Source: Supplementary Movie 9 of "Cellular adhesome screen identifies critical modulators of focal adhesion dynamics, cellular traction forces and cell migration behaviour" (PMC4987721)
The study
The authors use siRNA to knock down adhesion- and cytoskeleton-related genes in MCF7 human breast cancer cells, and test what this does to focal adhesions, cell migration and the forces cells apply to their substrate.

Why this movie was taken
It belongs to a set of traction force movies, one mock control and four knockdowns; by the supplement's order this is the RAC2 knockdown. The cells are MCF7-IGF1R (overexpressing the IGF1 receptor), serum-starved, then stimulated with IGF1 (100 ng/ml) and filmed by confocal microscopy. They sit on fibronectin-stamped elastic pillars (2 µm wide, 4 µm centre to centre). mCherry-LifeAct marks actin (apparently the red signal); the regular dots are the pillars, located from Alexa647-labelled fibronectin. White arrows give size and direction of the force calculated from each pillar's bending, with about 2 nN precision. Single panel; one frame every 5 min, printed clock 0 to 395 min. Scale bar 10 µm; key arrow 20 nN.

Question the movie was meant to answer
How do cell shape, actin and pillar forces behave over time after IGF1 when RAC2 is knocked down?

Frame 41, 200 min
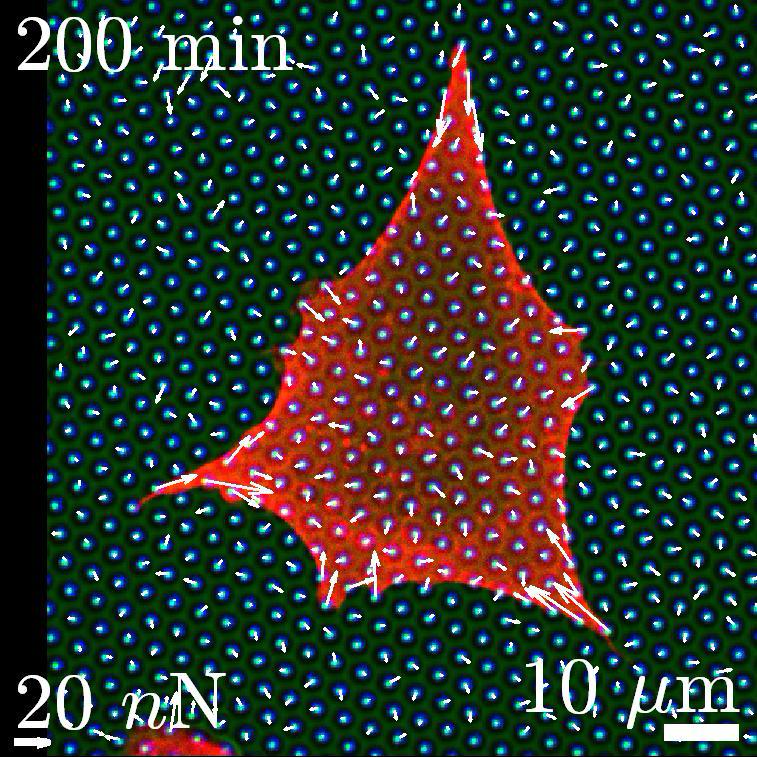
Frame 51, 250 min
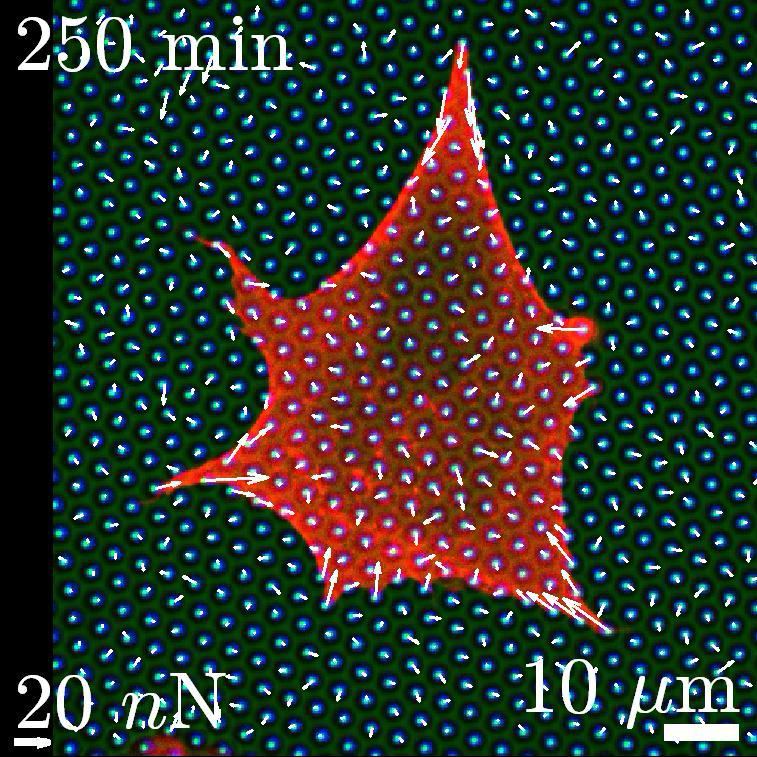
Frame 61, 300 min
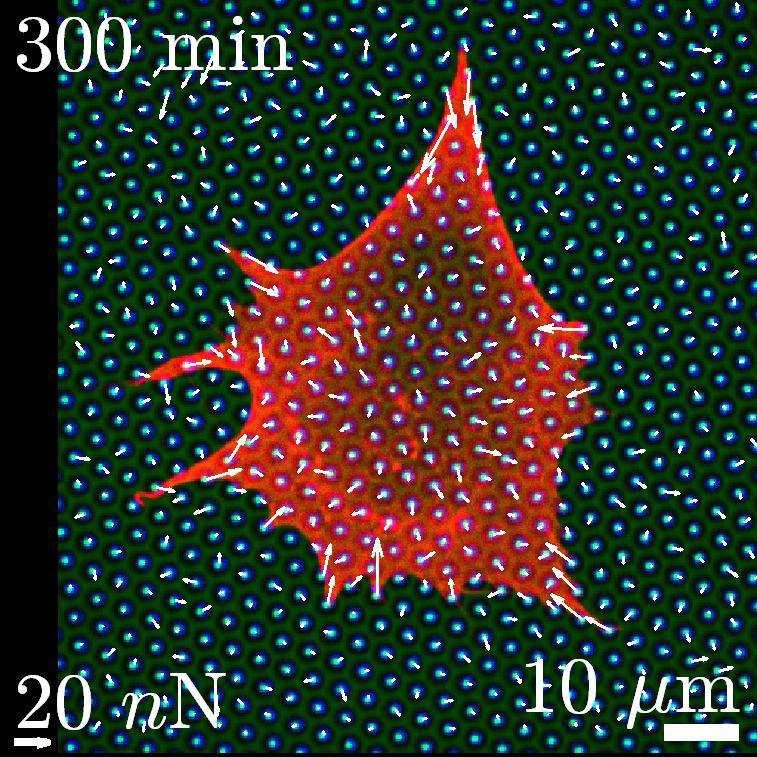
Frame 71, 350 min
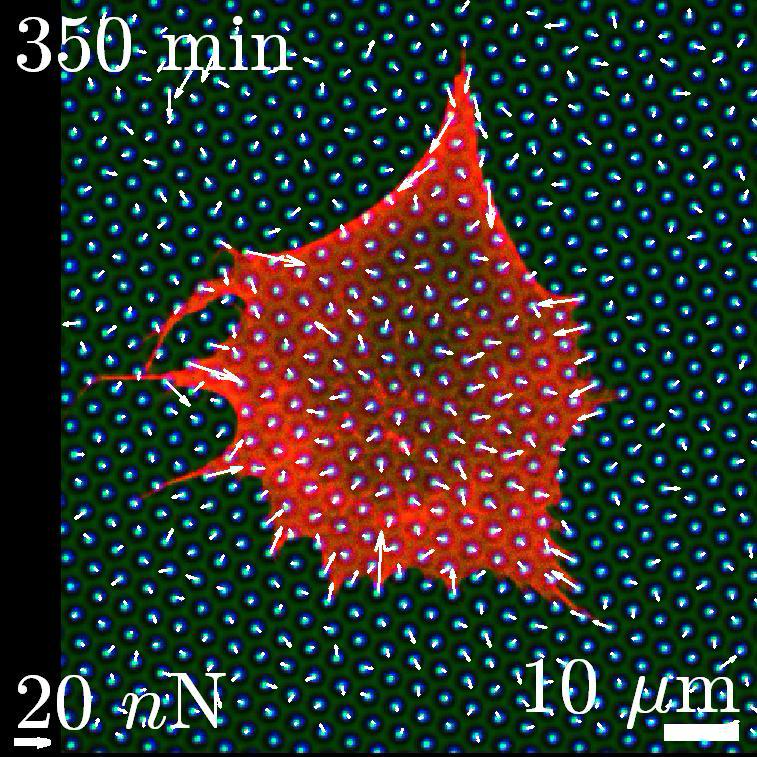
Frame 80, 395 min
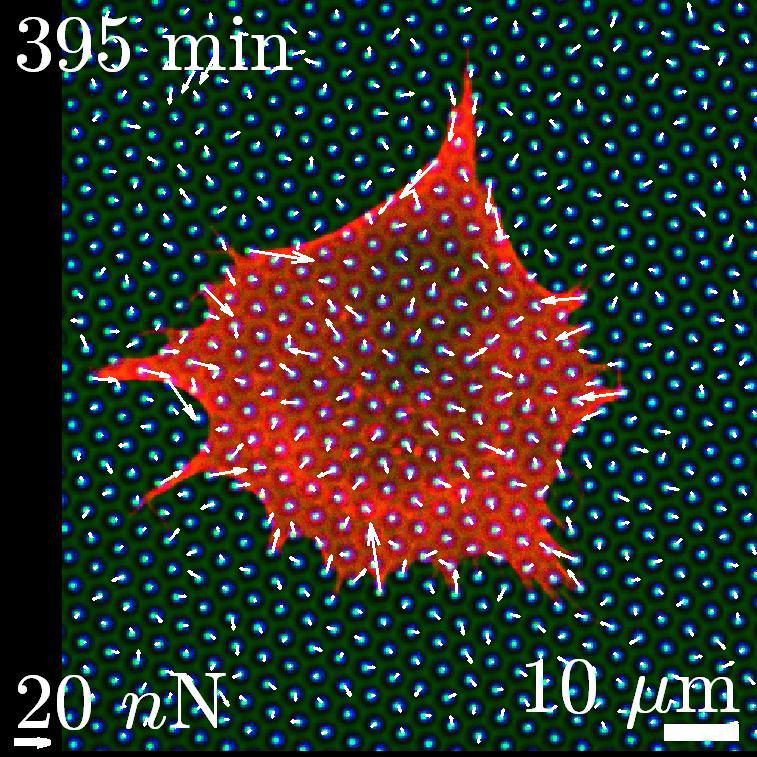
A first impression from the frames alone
Interior pillars appear to lean outward from the cell centre, opposite to the edge forces. The notes call the central deflections small and disordered. From about 280 min, several interior arrows recur with the same sense: toward the arms on the arm side and toward the flank on the flank side, as if splayed around the actin-poor zone. They look shorter than the edge arrows but longer than many on bare substrate. One possibility is mechanical: a nucleus or thick body pressed onto pillars by the tensed cortex would push them apart and partly balance the edge pull. The other is optical: a thick cell body acting as a weak lens would shift pillar images outward, as may happen under the rounded neighbour. Either would matter for reading the force maps. The pattern is judged by eye and needs statistics.

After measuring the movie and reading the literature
Pillars under cell bodies appear shifted outward
In this cell the small force arrows under the cell body point outward throughout the movie, and 5 of 7 measurable spread cells in five movies show the same clearly; light bending in the cell body is the likeliest cause, but that was not tested and a real push is not ruled out.

What cannot be settled comes first. The movies hold no cell height, pillar base or cell-removal reference, so the cause of the effect below is inferred, not shown.

Cells on elastic pillars normally bend them inward. The first reader noticed that, under the middle of this RAC2-knockdown cell, arrows seemed to point outward. They do. Averaged over frames 57-80, 84% of 106 interior pillars read outward, mean +2.9±0.3 nN, against -4.1 at the edge and +0.9 on bare pillars. Fitting the fibronectin spots directly, against a lattice made only from bare pillars, leaves 0.34-0.40 px outward inside and zero outside. The dating is wrong: frames 1-20 already show +3.9 nN, 96% of 70 outward.

It is not special to this knockdown. Of 7 spread cells measurable in five movies, 7 have a positive mean and 5 are clear; the two TPM1 cells are not. The centre of the pattern roughly follows this cell until frame 70, then departs from it. Fixed per-pillar offsets also persist (r=0.80 inside), so single arrows should not be trusted.

What makes it? The array hangs upside down and is viewed through the cell. A domed body denser than medium should act as a weak magnifier; with assumed values I estimate about 5 nN of false force. The one rounded neighbour, presumably thicker, gives 13 nN inside its rim and 3 nN just beyond its visible actin. Directions turn as it moves, and the shift is gone once it leaves. I favour refraction at about 50%.

The evidence is not one-sided. Eleven pillars that the cell covered later did not shift. A second, pillar-like green channel might have told a moved image from a bent pillar, but the answer depends on arrow masking, and along each pillar's own arrow there is no difference. The neighbour's ratio also overlaps that of bent edge pillars.

The chief rival, about 30%, is a real push. The nearest paper I opened, PMC4696517, finds rounding mitotic cells bending surrounding pillars outward by 3-15 nN. The size fits, although those pillars stand beside the cell.

The paper prints these arrows in Fig 5b; the passages read do not discuss them, and Fig 6 and S5 plot magnitude only. As only the top 5% of deflections were analysed, the effect under spread cells probably matters little to its conclusions. The lesson is a caution: in these maps, central arrows and the burst around the rounded neighbour should not be read as force without a reference image.

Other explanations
Mechanical splay by the cell body or nucleus pressing between pillars (about 30%). For: PMC4696517 measures 3-15 nN outward on pillars around rounding cells, the size seen here; the green test does not exclude bending. Against: those pillars stand beside the cell, at wide spacing, whereas here fibronectin is stamped on tops with 2 µm gaps; the neighbour roams freely and pillars beyond its red edge also shift. A simple downward dimple should tilt tops inward (inference). Untested: needs pillar bases and cell removal.
Reference-grid or fixed pillar offsets as main cause (about 10%). For: bare bias up to +0.94 nN, early-late correlation 0.80 inside and 0.88 bare. Against: a bare-pillar lattice leaves 0.34-0.40 px; the pattern is centred on cells in several movies.
Real outward adhesive tractions (about 5%). Against: an outward map under the neighbour is odd for a contractile cell (inference).
Something else (about 5%).
Chance or selection by eye: not supported for this cell (84-96% outward).

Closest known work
Nearest opened: PMC4696517 (passages). Mitotic MDCK and HeLa cells rounding between pillars push them outward, 3-15 nN. Same: sign and size. Differs: wide-spaced pillars at the cell's sides, mitosis, true bending. What is left: a smaller outward shift under spread MCF7 cells, cause open.
PMC5056408 (passages opened): confocal reference-free traction force microscopy; names 'intrusion effects' in pillar methods; no outward central shift or lensing in the passages returned.
PMC10799850 (passages opened): refractive-index traction force microscopy; no passage on cell lensing returned.
PMC4987721 (source): arrows printed, not discussed.
Searches 25-27, 30-32, 35 and 38 found no paper on cell-body lensing in pillar maps, but match only titles and abstracts of open papers, so absence is weak evidence.

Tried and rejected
- Onset at frame 57: rejected, present in frames 1-20.
- Fixed grid errors as the whole cause: unlikely, a bare-pillar lattice leaves the shift, though they shape single arrows (r=0.80).
- Covered-later pillars as a before/after test: came out flat (11 pillars).
- Dim-actin zone as the centre: its late weighted centre (411,343) fits no better than the mask centroid.
- Green/blue ratio to separate optics from bending: inconclusive; a first version returned no output.
- Slight inward readings 35-80 px outside the neighbour (-1.5 to -2.0 nN): not interpreted, as the main cell's own edge pillars fall in that area.
- TPM1 cells: not clear.

